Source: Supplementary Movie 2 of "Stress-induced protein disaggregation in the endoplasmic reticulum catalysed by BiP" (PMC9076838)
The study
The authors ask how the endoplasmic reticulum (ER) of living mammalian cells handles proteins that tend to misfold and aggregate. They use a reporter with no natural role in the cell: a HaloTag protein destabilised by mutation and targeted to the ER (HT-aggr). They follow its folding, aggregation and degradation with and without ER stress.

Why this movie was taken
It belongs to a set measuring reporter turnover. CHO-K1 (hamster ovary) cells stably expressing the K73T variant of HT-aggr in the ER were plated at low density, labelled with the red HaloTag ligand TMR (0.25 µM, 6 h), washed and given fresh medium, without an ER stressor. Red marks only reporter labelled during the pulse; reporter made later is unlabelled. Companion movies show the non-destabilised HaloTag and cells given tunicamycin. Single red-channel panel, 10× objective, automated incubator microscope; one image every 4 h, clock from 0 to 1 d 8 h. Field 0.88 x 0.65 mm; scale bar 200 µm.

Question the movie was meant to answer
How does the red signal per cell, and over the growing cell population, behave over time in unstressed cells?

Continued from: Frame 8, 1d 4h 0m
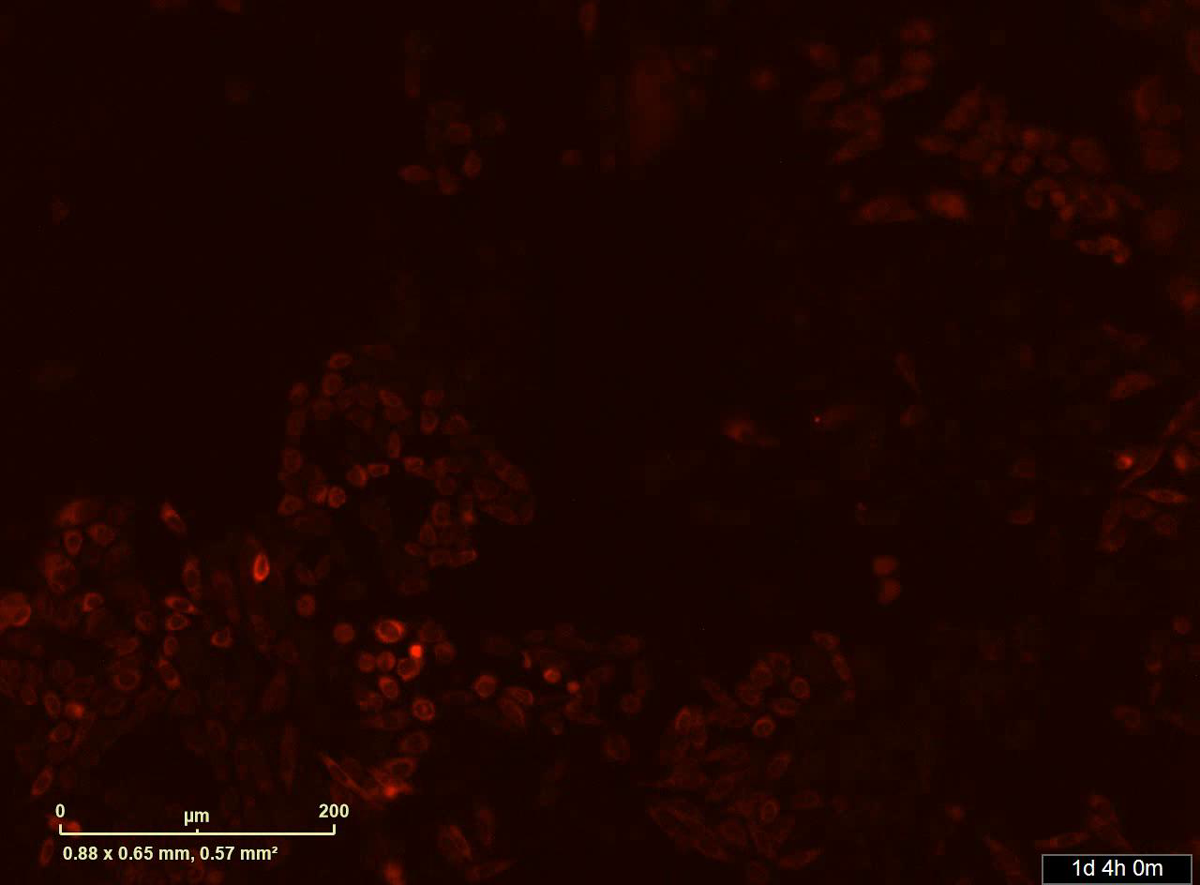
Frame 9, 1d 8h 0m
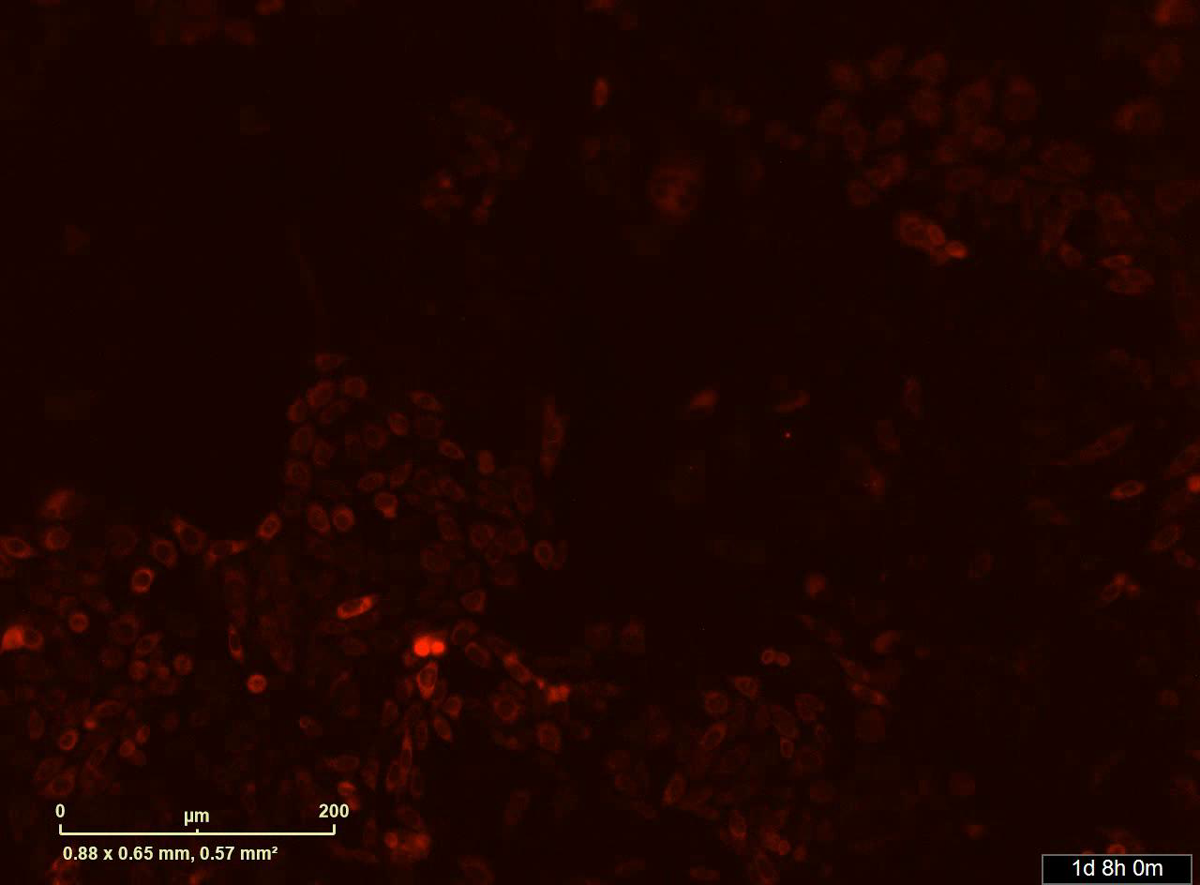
The CHO cells are closing gaps between colonies while continuing to divide. The central-left ring has filled with spread cells and now joins the colony below, as crawling and proliferation would produce. A small touching pair newly seen beside the lower arch has probably just divided, and a bright round cell in the close-up may be entering mitosis. The narrow cell is no longer where it was. The elongated cell farther into the colony carries nearly the same summed TMR, so it is probably the same cell after crawling about 60 µm.

The bright compact body has been replaced by two touching, unequal round bodies that together show over three times its TMR. One cell dividing cannot add that much, so a second bright body probably drifted in or a bright neighbour rounded up; dying or poorly attached cells would fit.

At 32 h, TMR still outlines many nuclei, without convincing inclusions in the colonies. Labelled area is about five times its 0 h value and summed TMR over four times, so the displayed total rose rather than fell. Since 24 h TMR per labelled area has dropped by about a tenth, and the isolated family's total by about a sixth. That could be the first net loss, from degradation, or dim, thin cells sinking below detection.

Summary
CHO cells translate HT-aggr K73T into the ER. The TMR pulse tags molecules folded well enough to bind it; after a clean washout this cohort could only be kept, shared among daughters, or lost. At 0 h, sparse cells carried it as rings or crescents around dark nuclei, at very unequal levels. Through 4–12 h, cells rounded, divided and passed label on; one isolated labelled body, possibly one cell or two overlapping sisters, became two, then probably three, then four. By 16 h, many daughters had reattached and spread. More divisions took that lineage to six cells at 20 h and about eight at 24 h, while colonies opened into arcs and rings. By 32 h, crawling and proliferation had filled the central-left ring and joined it to the colony below; labelled area had grown about fivefold, a doubling roughly every 14 h. TMR still outlined many nuclei, with no convincing inclusions in the colonies at this resolution. Summed displayed TMR rose with growth, so the label did not behave as a closed cohort.

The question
In unstressed cells, TMR per labelled area stays nearly level to 24 h, then is about a tenth lower at 32 h. Per labelled cell it falls by roughly a third over 32 h, far less than division alone predicts. Across the population, the displayed total rises more than fourfold as labelled area grows about fivefold. The isolated family shows that immigration is not the reason: its total rose about 3.7-fold by 24 h, then slipped. The wild-type HaloTag movie behaves similarly (total up about fivefold, less TMR per area), whereas in the tunicamycin movie, where cells barely multiply, the total is no higher at the end. The rise thus goes with growth. Residual ligand tagging new reporter is a likely cause; display non-linearity is another. The paper divides TMR by confluence, so its decay constant would include growth dilution. The visible-label area used here misses dim cells and understates that decline. The movie answers partly: label persists and is shared, but a degradation rate cannot be read from these frames.

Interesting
1. Related cells often divided within the same four-hour interval: a pair became four by 8 h, and two elongated neighbours became two touching pairs by 20 h. In the isolated lineage one branch probably divided one interval ahead of the other, at 8 versus 12 h, and again at 20 versus 24 h. Sisters may inherit similar timing; in leukaemia cells, sister cycle lengths correlate strongly (PMC6303304). I am moderately sure; overlaps could mislead. Imaging every 10 minutes with a nuclear marker would test it.

2. The isolated lineage's summed TMR rose as it divided. A closed cohort cannot do this, and an overlapping start does not explain it. Residual ligand is my leading guess, since it can persist through washes (PMC7255903). The rise is clear, its cause is not. Add a non-fluorescent HaloTag blocker after washout, use raw intensities, and compare with proteasome or lysosome inhibition.

3. Bright bodies of two kinds stand out: compact cell-sized ones, including the touching, unequal pair at 32 h, and specks of about 3–4 µm near faint cells from 20 h. The first may be dying or poorly attached cells; the second may be compacted reporter, lysosomes or debris. Viability and caspase dyes, plus confocal imaging with ER and lysosome markers, would separate these.

